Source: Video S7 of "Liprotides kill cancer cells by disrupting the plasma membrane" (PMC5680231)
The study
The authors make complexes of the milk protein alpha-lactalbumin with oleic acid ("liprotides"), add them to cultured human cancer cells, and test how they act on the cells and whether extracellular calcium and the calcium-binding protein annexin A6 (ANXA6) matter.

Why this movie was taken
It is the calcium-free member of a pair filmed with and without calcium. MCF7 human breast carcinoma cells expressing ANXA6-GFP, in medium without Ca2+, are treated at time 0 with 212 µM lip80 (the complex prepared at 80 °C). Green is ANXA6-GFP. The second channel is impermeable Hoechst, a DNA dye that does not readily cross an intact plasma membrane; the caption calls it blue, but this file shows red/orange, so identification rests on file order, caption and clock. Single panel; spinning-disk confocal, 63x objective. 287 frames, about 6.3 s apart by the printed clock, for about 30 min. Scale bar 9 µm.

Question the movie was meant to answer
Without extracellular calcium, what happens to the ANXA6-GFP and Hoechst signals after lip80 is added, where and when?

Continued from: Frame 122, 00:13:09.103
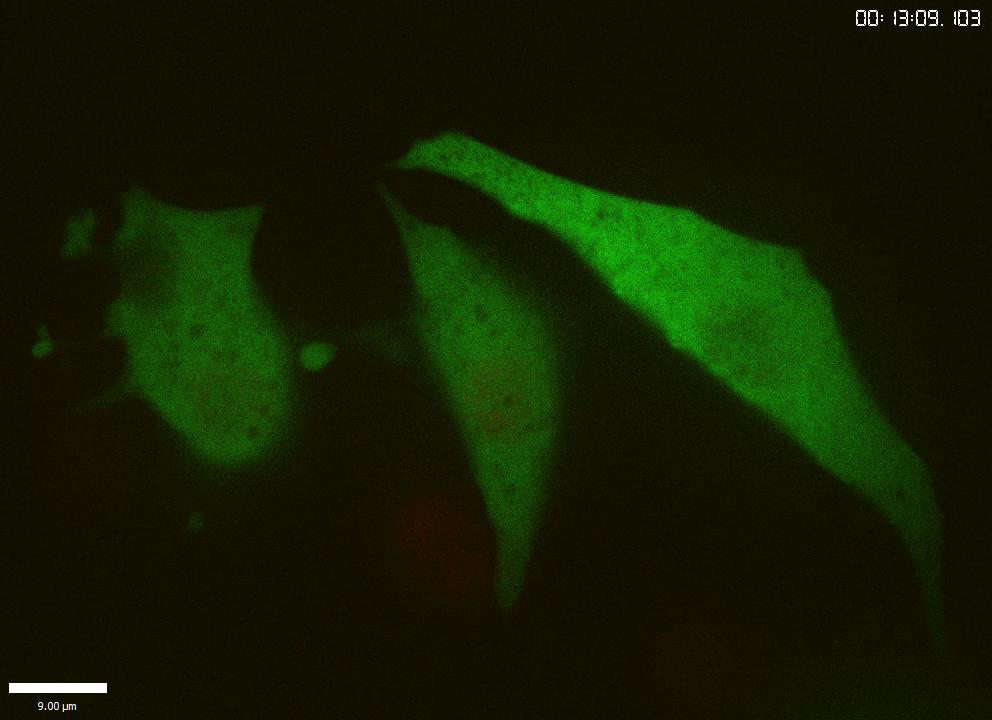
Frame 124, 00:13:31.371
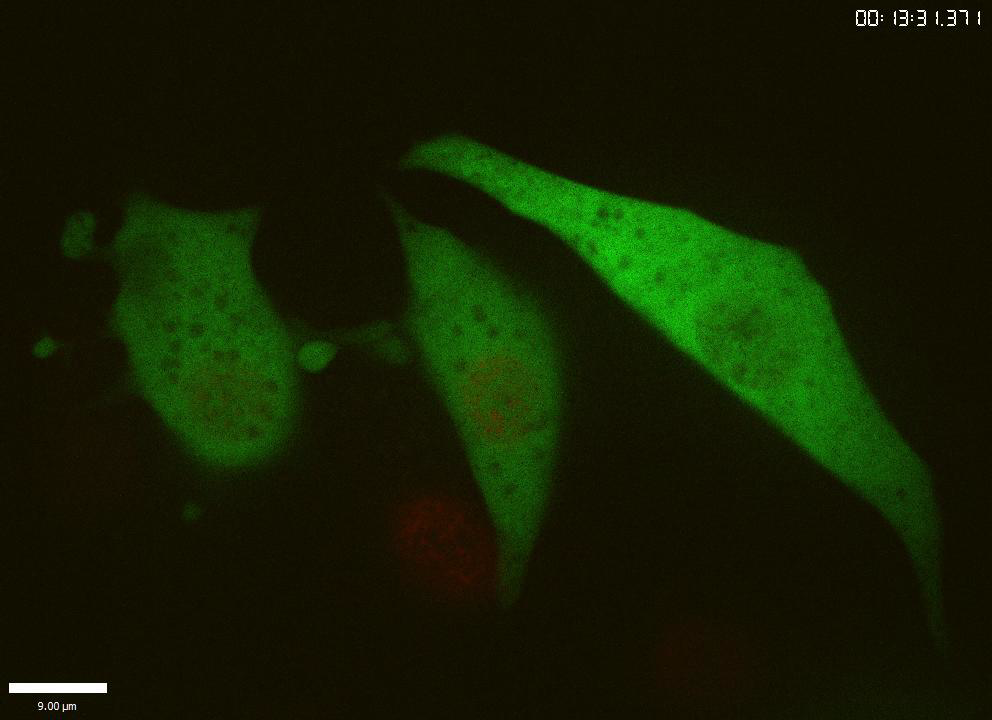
The cells' nuclear envelopes still hold ANXA6 back: the brightest cell's nucleus is again a distinct, dimmer oval, and the middle and left nuclei are outlined too. This appears after a 16-second pause in the recording, along with sharper round organelles, so focus has almost certainly been reset to the nuclei and their earlier fading was optical.

With the nuclei in focus, Hoechst is clearly bound to DNA. It shows grainy, chromatin-like texture in the middle nucleus and in the neighbouring non-expressing cell's nucleus, a weak tint in the left nucleus, and faint round patches below the left and brightest cells, probably further nuclei. The brightest cell's nucleus has little, barely more than its cytosol. The sudden gain is mostly focus, but staining in the middle and neighbouring nuclei is now roughly three to four times that at time 0. The patch near the left cell has not gained, so a brighter exposure does not explain the rise. This fits slow, uneven dye entry rather than a rupture.

ANXA6-GFP dims for one frame and recovers in all cells together, as after each earlier pause, so this is not protein loss. It remains cytosolic, without a membrane rim.

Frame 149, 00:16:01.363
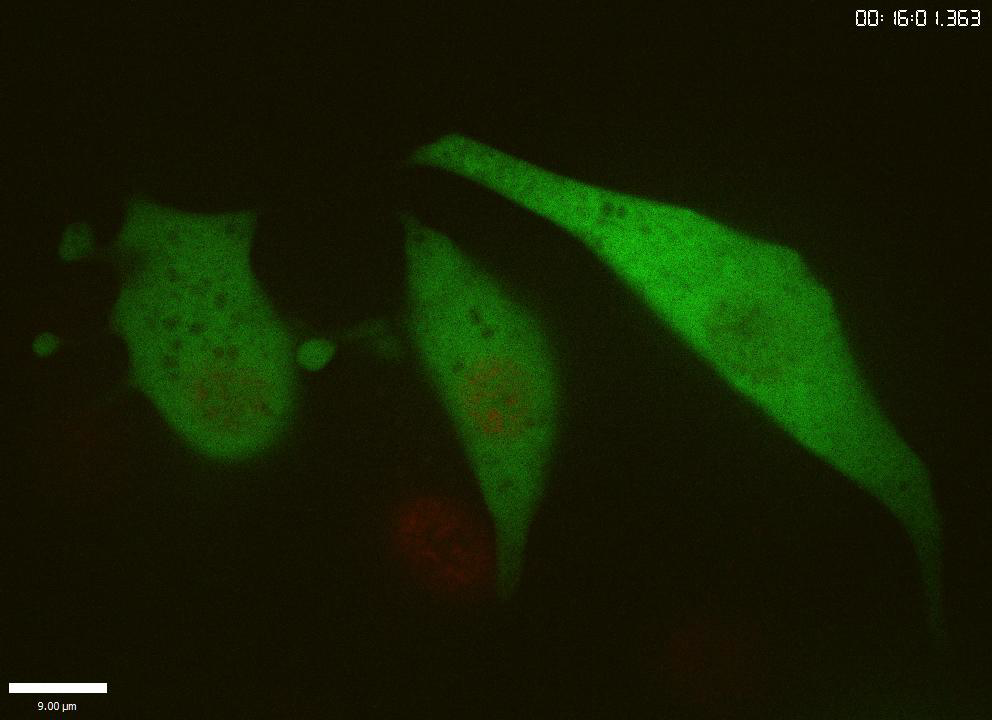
The cells keep retracting slowly, while ANXA6 stays cytosolic and no membrane gives way abruptly. The middle cell's thin upper process withdraws by about 2–3 µm, its side facing the left cell pulls in slightly, and the brightest cell's upper end narrows to a fine tip. Adhesion or cortical support is probably still weakening, from lip80, low calcium or both. The small ball below the left cell fades out within the first minute, through detachment, leakage or leaving the focal plane, while the larger balls still hold annexin.

Hoechst stays grainy over chromatin in the middle and neighbouring nuclei and weak in the left one, with no clear rise, so any dye entry remains slow. The brightest cell's nucleus still lacks clear staining.

ANXA6-GFP falls gradually, and the brightest cell's nucleus and small organelles blur, fitting bleaching plus a small focal shift. Minor protein leakage cannot be excluded, but no annexin gathers at the plasma membrane, so there is still no sign of calcium-driven binding.

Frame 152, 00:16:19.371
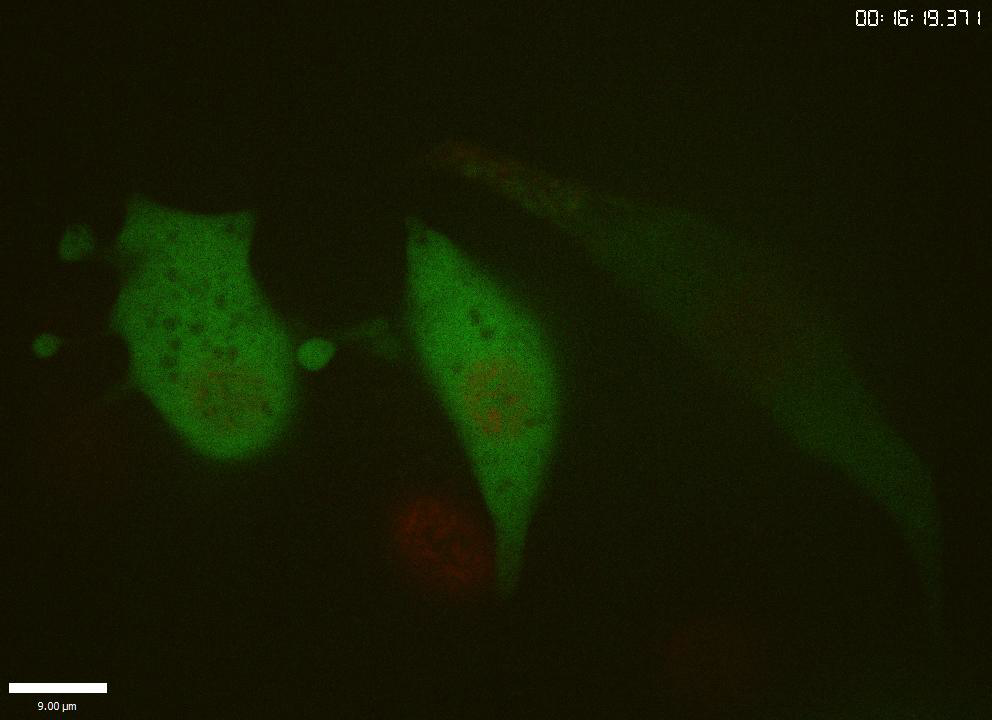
The brightest cell's plasma membrane has ruptured, and its cytosolic ANXA6 pours out within about 18 seconds. By 16:07 the thin upper end has emptied behind a sharp boundary while the rest of the cell stays nearly full. By 16:13 a second loss appears in the middle of the body, deepest along the outer flank beside the nucleus, where an annexin haze spreads outward; the tail is still full. By 16:19 only a ghost remains. The other two cells stay bright, so this is not an imaging change. The two separate sites suggest a first breach near the upper tip and then a larger one on the outer flank, which would drain so long a cell much faster than a hole at one end.

No annexin rim or cap forms to seal it, as expected without calcium entry, although this cannot show that annexin would have saved the cell.

Grainy Hoechst-channel signal appears where the tip empties, perhaps dye binding RNA or mitochondrial DNA, together with a faint network in the annexin channel. The nucleus shows at most a trace. This cell had the least nuclear dye of the three beforehand, so slow staining did not predict rupture.

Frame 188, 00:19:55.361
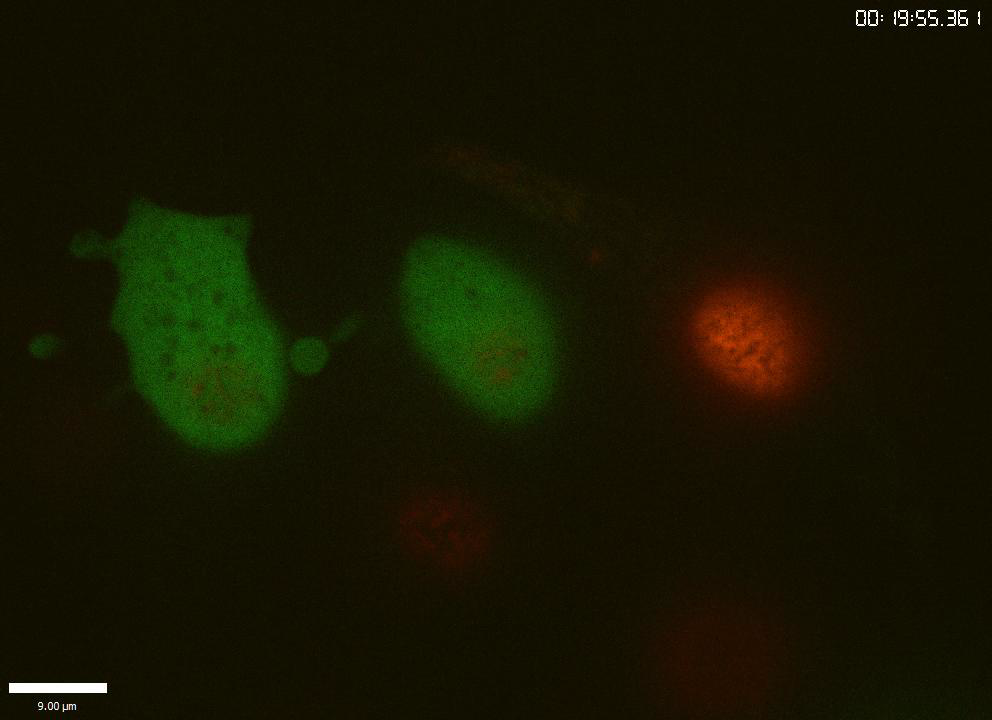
The ruptured cell's barrier stays open: its soluble ANXA6 is essentially gone by 16:25, and Hoechst then accumulates on its DNA for more than three minutes, revealing chromatin texture. Protein leaves much faster than the nucleus stains, probably because abundant DNA keeps binding dye supplied at low concentration, so slow staining does not imply a small hole. The nucleus looks slightly more compact and textured, perhaps through chromatin condensation, though focus may contribute. No annexin-lined plasma membrane remains, fitting the lack of calcium to anchor it; only a faint granular residue lingers at the emptied tip, in the annexin and Hoechst channels.

The middle cell rounds up while still holding most of its ANXA6. Its upper tip blunts by 17:31, then its lower tail, slowly shortening at first, pulls in about 12 µm from about 18:20 and is fully withdrawn by 19:55, leaving a smooth oval. Failing adhesion, contraction or swelling could each do this. Its weak nuclear dye does not rise, so it has not ruptured. The annexin-filled ball between the left and middle cells enlarges slightly and dims, suggesting swelling, while its strand breaks from the middle cell. The presumed neighbour below the brightest cell starts gaining Hoechst at about 19:00.

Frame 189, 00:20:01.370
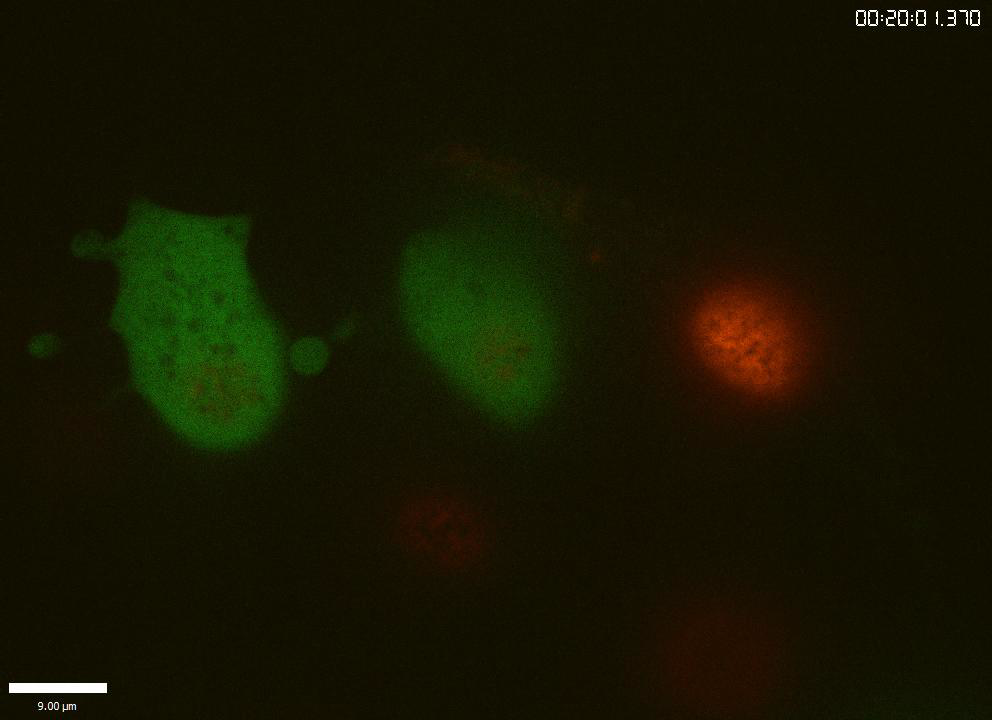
The middle cell's plasma membrane has now ruptured too, and its cytosolic ANXA6 is escaping. Within one 6-second step the whole cell dims, most along its upper flank facing the ruptured cell, where the edge blurs and a faint annexin haze spreads a few micrometres outward. The left cell and the nearby annexin-filled ball keep their brightness, so this is not an imaging change. The opening probably lies on that upper flank, with annexin diffusing toward it from the rest of the cell. Such rapid loss of a protein of roughly 100 kDa points to a large hole rather than small lipid defects.

Rupture follows within minutes of this cell's rounding, so swelling or membrane tension may have helped tear a bilayer weakened by oleic acid, though the timing alone cannot prove it. ANXA6 forms no cap or rim at the breach, again as expected without calcium entry. Hoechst has not yet risen in the nucleus, matching the first cell, where protein left well before DNA stained.

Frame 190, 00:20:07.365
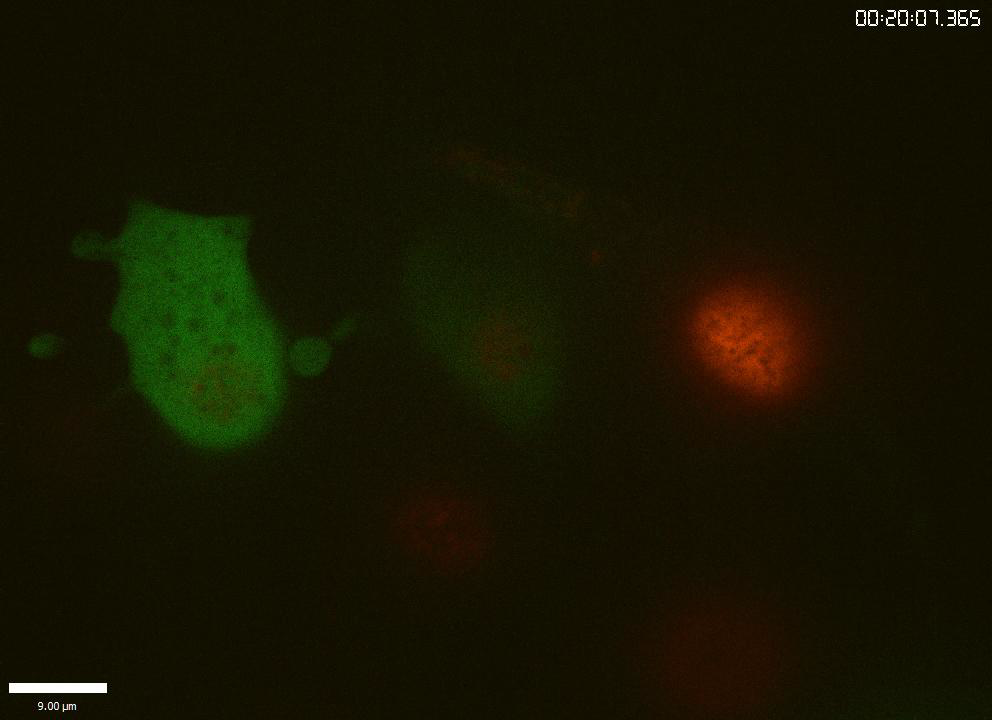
The middle cell has now lost most of its cytosolic ANXA6, leaving a faint ghost about 12 seconds after it was last seen intact. The left cell and the annexin-filled balls beside it keep their brightness, so their membranes still hold protein in. What remains in the middle cell lies mainly along the flank facing the left cell and toward the lower end, while the upper flank facing the first ruptured cell is nearly empty. This supports a breach on that upper flank.

The ghost keeps the cell's oval outline, so annexin probably diffuses out through a wide opening rather than being squeezed out by collapse. Crossing a cell this size by diffusion would take roughly these few seconds, so the hole offers little resistance. No membrane-bound rim is left behind, fitting annexin with no calcium to anchor it.

Hoechst stands out more in this nucleus, but mostly because the overlying annexin has gone; clear new DNA staining has not yet begun.

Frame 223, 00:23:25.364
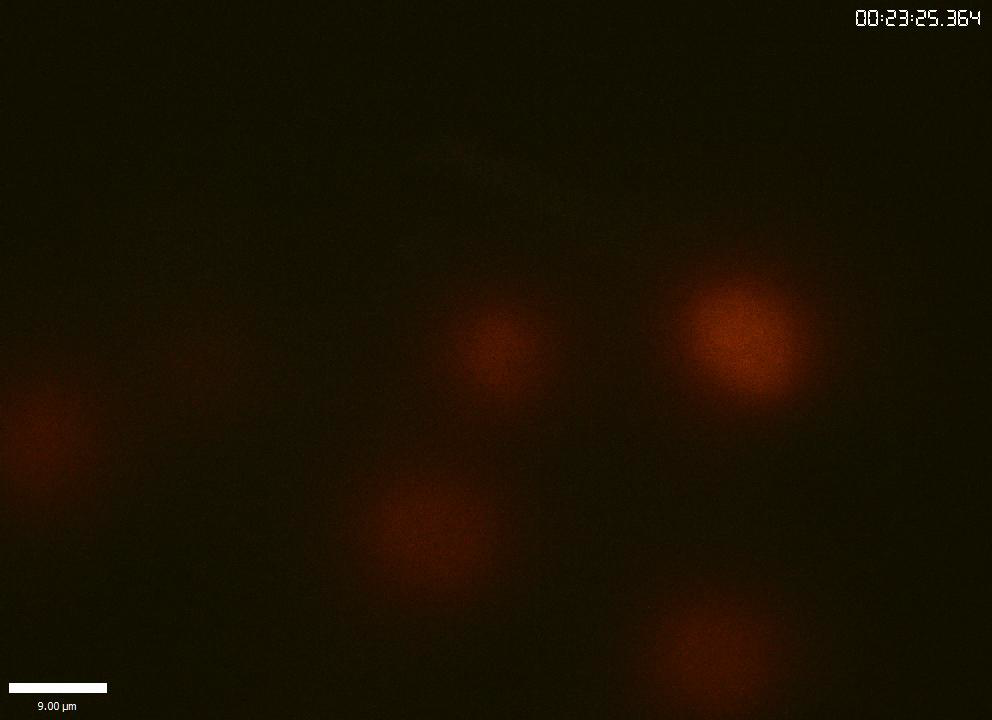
The left cell has now ruptured as well, so all three ANXA6-GFP cells have lost their cytosolic annexin. It stays full to 21:55, and at 22:01 annexin haze spreads from its outer flank, away from the middle cell, so the opening probably lies there. The cell is a faint ghost by 22:19 and empty by about 22:25. Focus is drifting, but defocus alone would leave a haze, and Hoechst-stained nuclei remain visible. Its annexin-filled balls fail first: the one facing the middle cell, slightly swollen, vanishes within one step after 20:49, and the one on the far side, drawn in toward the cell, is gone by 21:43. Their membranes probably gave way separately.

Before emptying, the left cell narrows and its ragged outline smooths, resembling the middle cell's rounding, though drift exaggerates this. Shape loss before rupture in two cells fits failing cortical support, without proving cause. No annexin rim or cap is visible.

Hoechst rises in the middle nucleus from about 20:30, after its annexin escaped, repeating the protein-first order, but is only faint over the left nucleus. Three presumed non-expressing neighbours' nuclei also brighten gradually, one beside the left cell from about 20:30, suggesting their membranes leak too. The first ruptured cell's nucleus looks dimmer, probably from defocus or bleaching rather than DNA loss.

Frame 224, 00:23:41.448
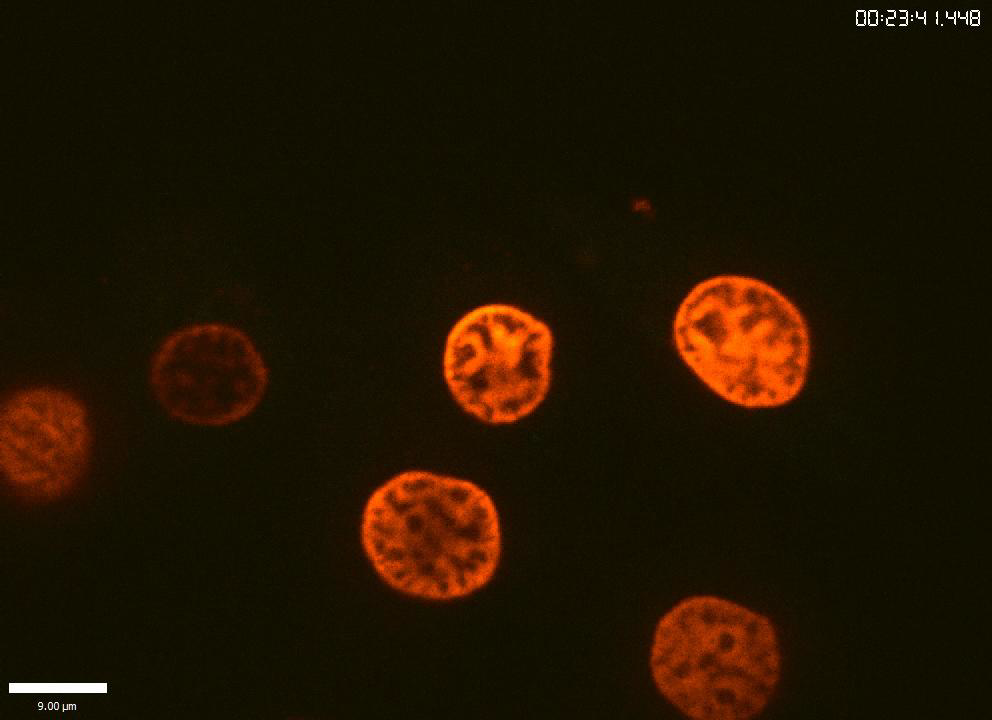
The three ANXA6-GFP cells have truly lost their soluble annexin: now that the nuclei are sharp again, no cytosolic ghost, rim or patch of ANXA6 remains. Annexin with no calcium to hold it on phospholipid would wash out like this.

All six nuclei, including the three presumed non-expressing neighbours, now show Hoechst-stained chromatin, so dye has reached the DNA of cells with and without the tagged annexin. Their sudden gain within 16 seconds is refocusing, not a burst of entry, and confirms that the first ruptured cell's nucleus dimmed through defocus.

The left nucleus, whose cell emptied last, is the weakest and stains mainly along its edge. Dye is probably binding peripheral heterochromatin first and has had less time to fill the interior. The better-stained nuclei show coarse chromatin strands around dark gaps, some probably nucleoli; altered ions after lysis may have coarsened it. The nuclei remain whole, fitting necrotic-type lysis better than apoptotic fragmentation.

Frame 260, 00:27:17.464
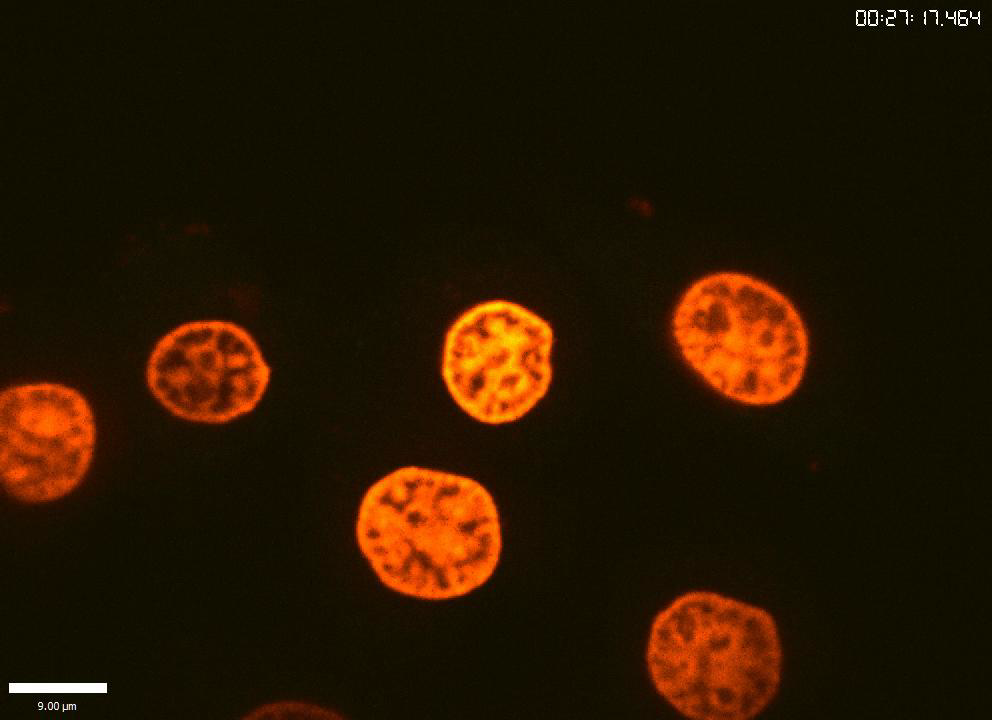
The lysed cells keep taking up Hoechst, and the interiors of their nuclei catch up with the edges. The left nucleus, whose cell emptied last, changes most: its stained rim roughly triples in signal by 27:17 while the interior, at first about half as bright, quadruples and shows chromatin strands. The non-expressing neighbour below the middle cell fills its darker centre, mostly by 25:29. Outlines stay sharp while this happens, so a focus shift alone is unlikely. Dye probably diffuses through the opened cells and is partly held up by the outer DNA, although denser chromatin at the nuclear edge would also keep the rim brighter.

The middle nucleus still brightens, whereas the first ruptured cell's nucleus levels off, perhaps as its binding sites fill while bleaching continues. The neighbour left of the left cell also brightens, and a seventh stained nucleus emerges at the field's lower edge.

Nuclei keep their size without fragmenting, and no ANXA6 reappears in cytosol or on membrane, so nothing suggests the plasma membranes have resealed.

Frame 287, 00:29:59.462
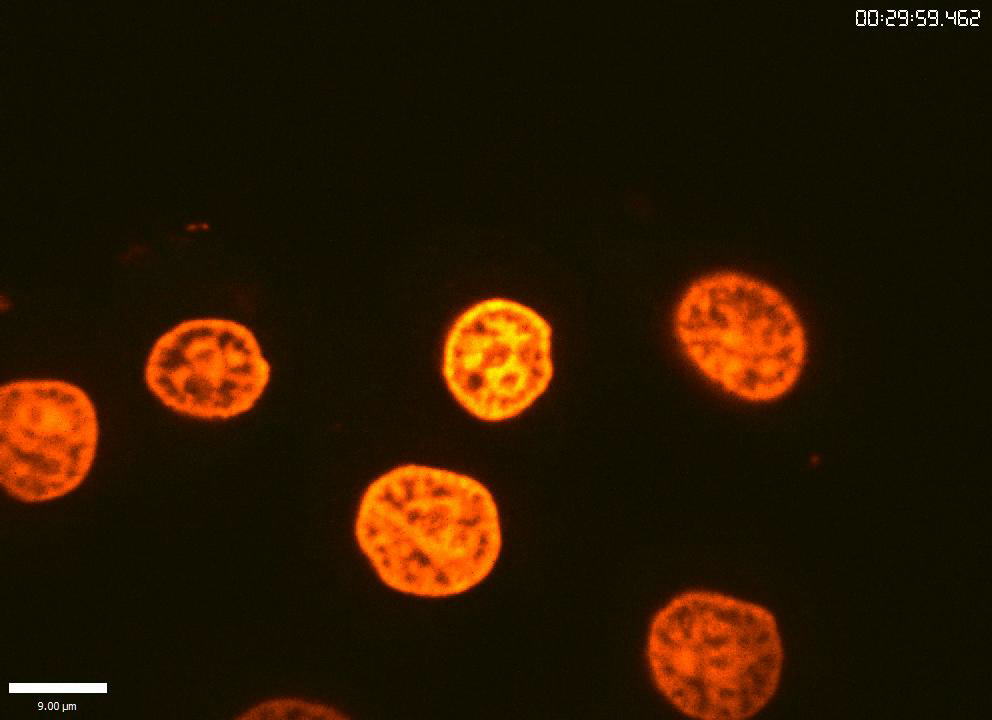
The lysed cells are still taking up Hoechst as the movie ends, with the latest-opened cell catching up fastest. The left nucleus brightens steadily through 29:59 as its interior chromatin approaches the rim in intensity. The non-expressing neighbours, including the one beside it, also gain dye. The middle nucleus and the neighbour below it seem to change little only because most of their signal is near the display's ceiling; the part that can still grow does so, so their DNA is probably not yet saturated.

Only the first ruptured cell's nucleus dims slightly, but its chromatin pattern and section also shift, so drift may contribute as much as the saturation and bleaching I proposed.

No ANXA6 returns to cytosol or membrane; the faint annexin-channel signal over the nuclei follows chromatin and dye brightness, so it comes from the dye or its display, not annexin. Nuclei remain whole, without apoptotic-type fragmentation. Thus, without external calcium, these three cells kept annexin cytosolic until abrupt rupture, then lost it within about half a minute. This movie alone cannot show that calcium or ANXA6 would have prevented it.

